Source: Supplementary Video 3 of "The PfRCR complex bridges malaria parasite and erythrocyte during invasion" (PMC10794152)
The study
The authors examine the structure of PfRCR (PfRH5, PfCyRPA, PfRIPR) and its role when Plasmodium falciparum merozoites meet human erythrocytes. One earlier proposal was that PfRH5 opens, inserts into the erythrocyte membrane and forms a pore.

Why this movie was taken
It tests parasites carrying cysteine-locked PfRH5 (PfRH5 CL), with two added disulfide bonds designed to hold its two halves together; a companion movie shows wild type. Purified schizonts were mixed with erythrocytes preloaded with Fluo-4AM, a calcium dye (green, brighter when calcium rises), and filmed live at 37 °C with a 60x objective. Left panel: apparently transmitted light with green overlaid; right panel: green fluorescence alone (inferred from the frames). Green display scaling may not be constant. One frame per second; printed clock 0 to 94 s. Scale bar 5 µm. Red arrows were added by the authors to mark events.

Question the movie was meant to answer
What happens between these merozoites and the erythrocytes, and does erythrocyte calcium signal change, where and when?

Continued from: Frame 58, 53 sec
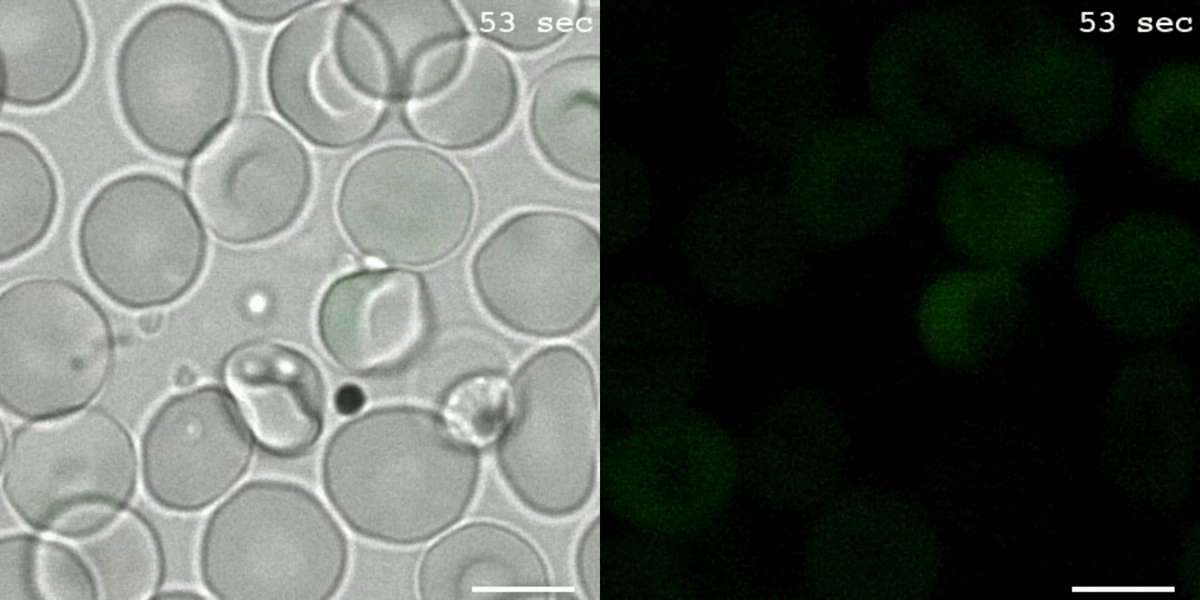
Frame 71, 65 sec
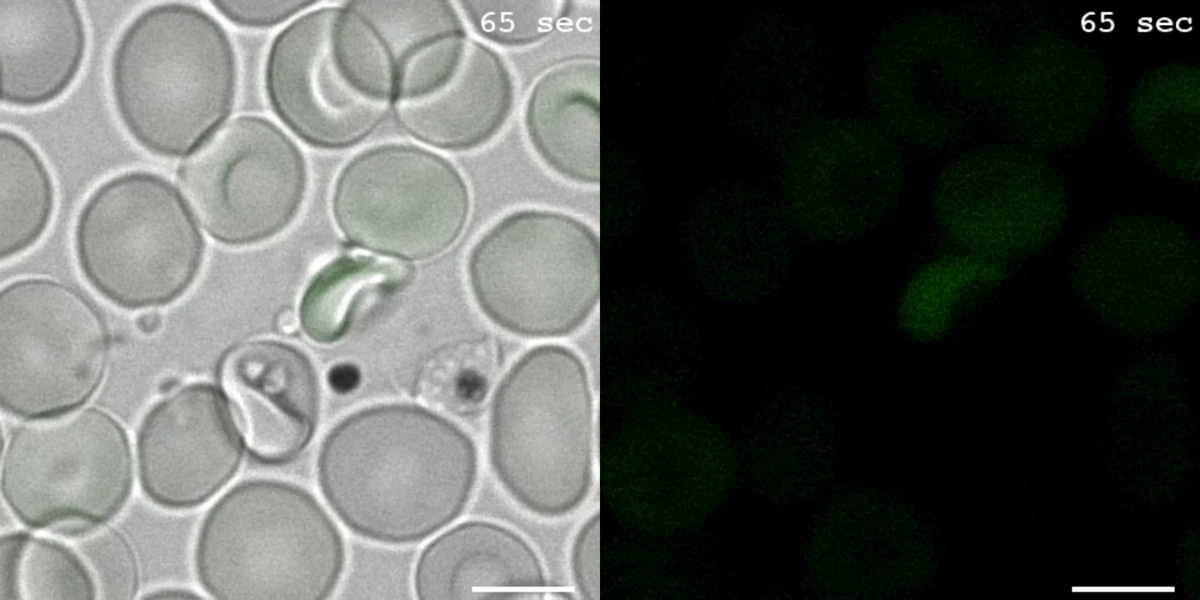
The haemozoin-associated erythrocyte, about 50 s after its contact focus, goes from creased to a narrow, curved form. Most of the change occurs between 55 and 59 s and is then held to 65 s. Merozoites at its rim may have renewed their pulling, or the flexible cell may be folding or rolling onto its edge. Calcium-driven potassium and water loss could add shrinkage, but a side view would hide the true volume. No spikes identify echinocytosis. Its Fluo-4 still fills the thicker side and forms no new focus, which fits a longer optical path there better than a fresh calcium influx.

Another merozoite reaches this cell's free end by 63-65 s, without a detectable Fluo-4 response. The oval cell remains folded and shows no focus. The fourth erythrocyte stays smooth and its round body is no longer clear, so its internalisation remains unresolved.

A granular, pigmented body beside the large erythrocytes is probably another late-stage parasite or its remnant; its changing appearance follows focus, so rupture cannot be inferred.

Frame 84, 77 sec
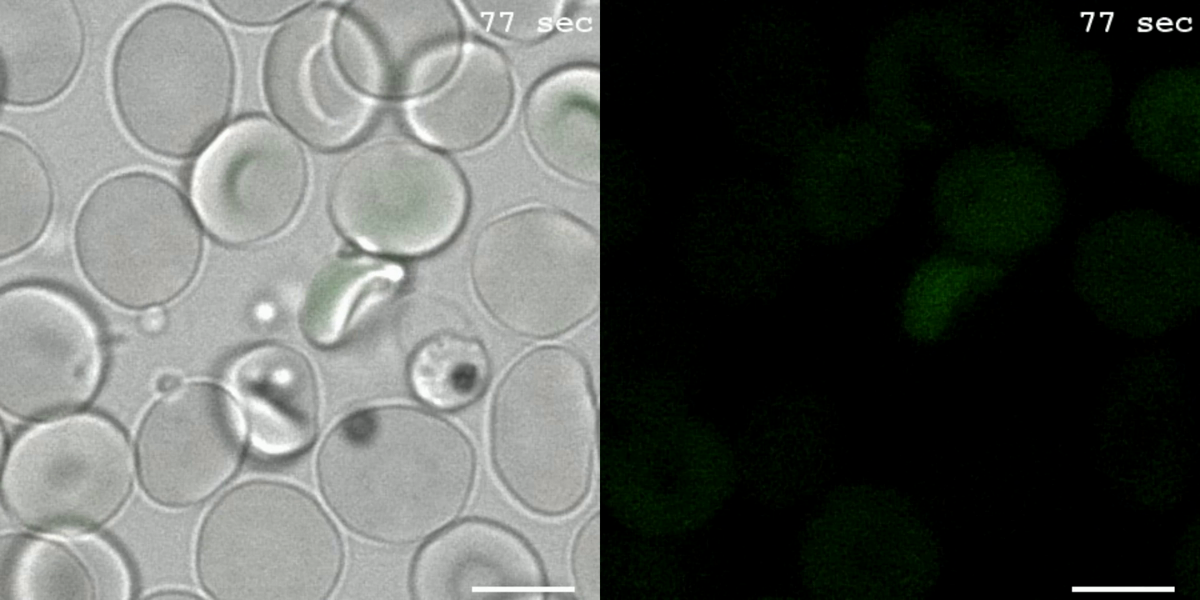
Little invasion-related activity continues: no new contact clearly begins, no erythrocyte becomes spiky, and no merozoite visibly enters. The curved haemozoin-associated erythrocyte holds its shape even as the merozoite beside its thicker end separates by about a micrometre and drifts out of focus from about 73 s. That merozoite is therefore not needed to maintain the bend, which favours an edge-on or folded cell, perhaps held by adhesion to its neighbour, though other parasites could still be pulling and calcium-driven shrinkage remains possible.

Its Fluo-4 stays one-sided without a new focus. It dims together with uncontacted cells across the field, so bleaching, not calcium removal, is the likely reason. A merozoite stays on the fourth erythrocyte's rim without strong deformation or a new Fluo-4 response, consistent with weak attachment.

The residual body drifts over or under the large erythrocyte's rim, so overlap alone again does not mean internalisation. A faint larger outline beside the granular, pigmented body suggests a late-stage parasite within a haemoglobin-depleted host membrane, though this is a guess.

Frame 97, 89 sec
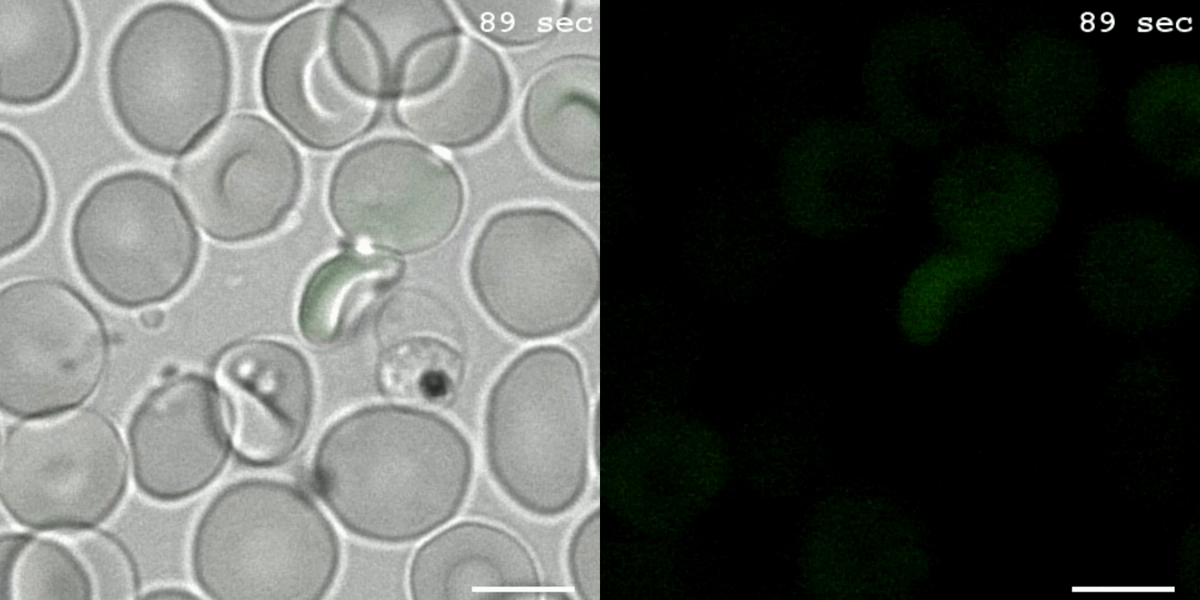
The population looks spent: merozoites still touch erythrocytes, but none visibly indents, triggers a Fluo-4 focus or enters. A refractile body, probably a merozoite, overlaps the first-engaged erythrocyte, the smooth cell touching the curved one, at 79 s and reaches its opposite rim by about 83 s without deforming it or raising a new focus. This fits weak surface contact or free drift, perhaps because ageing parasites are losing invasive competence, though nothing here measures that. This host still holds about 1.5 times the Fluo-4 of its uninvolved right-hand neighbour, so its earlier calcium rise has not visibly reversed.

The curved cell keeps its bend and uneven Fluo-4, and the oval cell stays folded more than 60 s after onset. Two refractile spots have held the same places within the oval cell's outline since about 45 s, but they could be merozoites above, below or inside it, or optical effects of the fold. Neither cell forms spikes.

The residual body drifts about 4 µm across the large erythrocyte and off its edge by 87 s, so it was never inside. The granular parasite, still intact, shifts with a now clearer pale outline, strengthening the guess of a haemoglobin-depleted host.

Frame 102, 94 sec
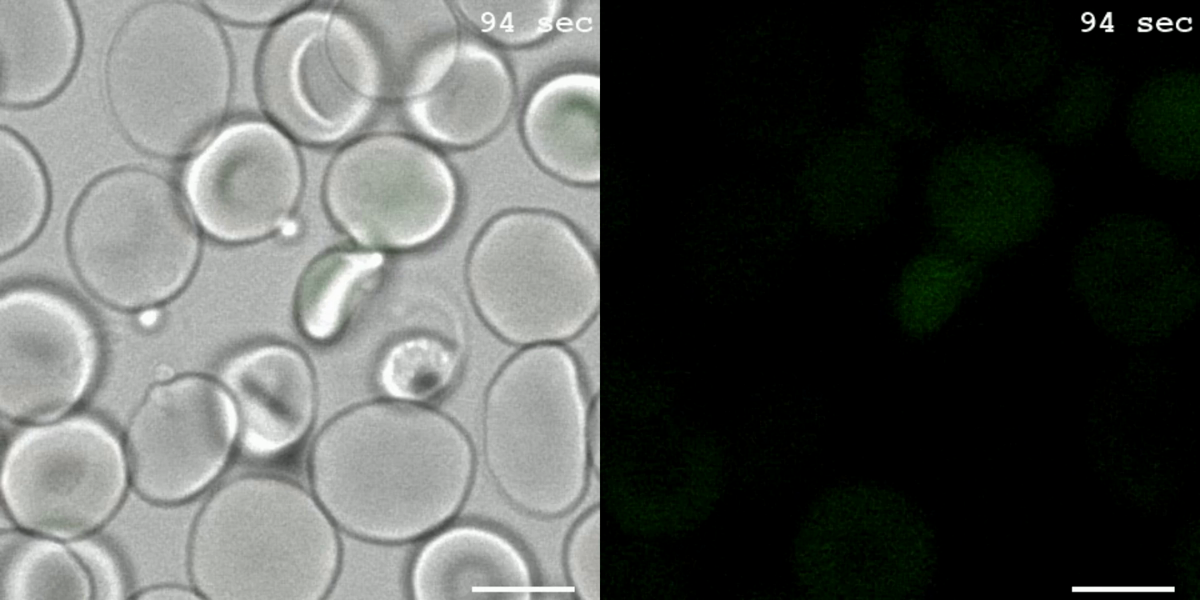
The encounter ends with no new invasion step: no merozoite visibly indents an erythrocyte, raises a Fluo-4 focus or enters, and no cell forms spikes. A strong focus change from 91-92 s brings small refractile bodies, probably merozoites, into view at the rims of two smooth erythrocytes, so some remain near hosts without deforming them. The same change removes the two spots within the oval cell, which shows only that they lay at another height, so whether they were inside stays open; the fold persists. The curved cell looks slightly shorter and its Fluo-4 more confined to the thick end, which fits tilt or focus better than calcium influx. The residual body overlaps the large erythrocyte again, then clears it by 94 s.

Overall, four erythrocytes contacted by these merozoites produced local, transient Fluo-4 foci, each accompanied by an abrupt whole-cell rise that outlasted the focus. The first-engaged cell still exceeds its uninvolved right-hand neighbour by about half, having matched it before. If the disulfides held PfRH5 closed, its opening into a pore is not required for these signals. Their molecular source remains unresolved, and entry is probable at some contacts but not proven.

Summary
In other work, surface ligands and the actomyosin motor let a merozoite deform an erythrocyte before PfRH5 binds basigin and a calcium signal appears at the contact (PMC4344246). Here, merozoites cluster among erythrocytes at 0 s. The haemozoin-associated cell is creased beside its pigment within the first second, the first-engaged cell folds by 1-2 s, and a third is dented by 7 s. Fluo-4 then rises abruptly through each whole cell, at 6 s, 7 s and 9 s respectively, with a focus forming at the contact within about a second. The deformed cells round up, the foci are gone by 17 s, and the cell-wide rises remain. In the third cell, a merozoite-sized body passes from the rim to just inside it by 20-22 s. A fourth cell buckles by 21 s, brightens throughout at 35-36 s and carries a focus at 36-46 s. The oval cell folds from about 27 s without a detectable signal. The haemozoin-associated cell becomes narrow and curved by 59 s. Later contacts produce no new signal. No erythrocyte becomes spiky, and entry is probable but not proven. The haemozoin belonged to an external residual body.

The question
Largely answered. Merozoites with locked PfRH5 deform erythrocytes, and calcium signal rises in four of them, both as a transient focus at the contact (about 10 s) and as an abrupt whole-cell rise that outlasts it. Uncontacted neighbours show no such step, so bleaching, focus or display scaling cannot explain it. The first-engaged cell goes from matching its uninvolved right-hand neighbour to about 1.5 times as bright and stays so to the end.

In the wild-type companion movie, two contacted erythrocytes also brighten throughout within about a second, at 10-11 s, and a third rises more slowly. The locked parasites therefore give the same kind of response, although display and bleaching differ too much to compare its size. If the disulfides held, PfRH5 opening into a pore is not needed. The movie cannot confirm locking, identify the calcium source or prove entry.

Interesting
1. All four hosts brightened throughout, whereas in earlier wild-type filming most signals were punctate and a strong flux spreading through the cell before echinocytosis accompanied only about 5% of invasions (PMC4344246). Smaller whole-cell rises may often go unseen. Sure of the rises, unsure why they differ. Test with calibrated ratiometric imaging, with and without external calcium.

2. Foci stay compact for several seconds after the cytosol has brightened, and two of them move about 1 µm inward from the rim. Calcium or dye may be trapped at the junction or in apical organelles and carried in with the merozoite. Fairly sure of the movement, unsure of the cause. Test with a calcium-insensitive dye, a membrane marker and fast three-dimensional imaging.

3. No locked-parasite host becomes spiky, although one wild-type host does by about 27 s, some 17 s after its rise. The haemozoin-associated cell instead turns narrow and curved about 50 s after its rise. Chance, a smaller calcium load or a different shape response could explain this; one movie of each kind cannot say. Test by scoring many invasions, with volume imaging and a Gardos-channel blocker.

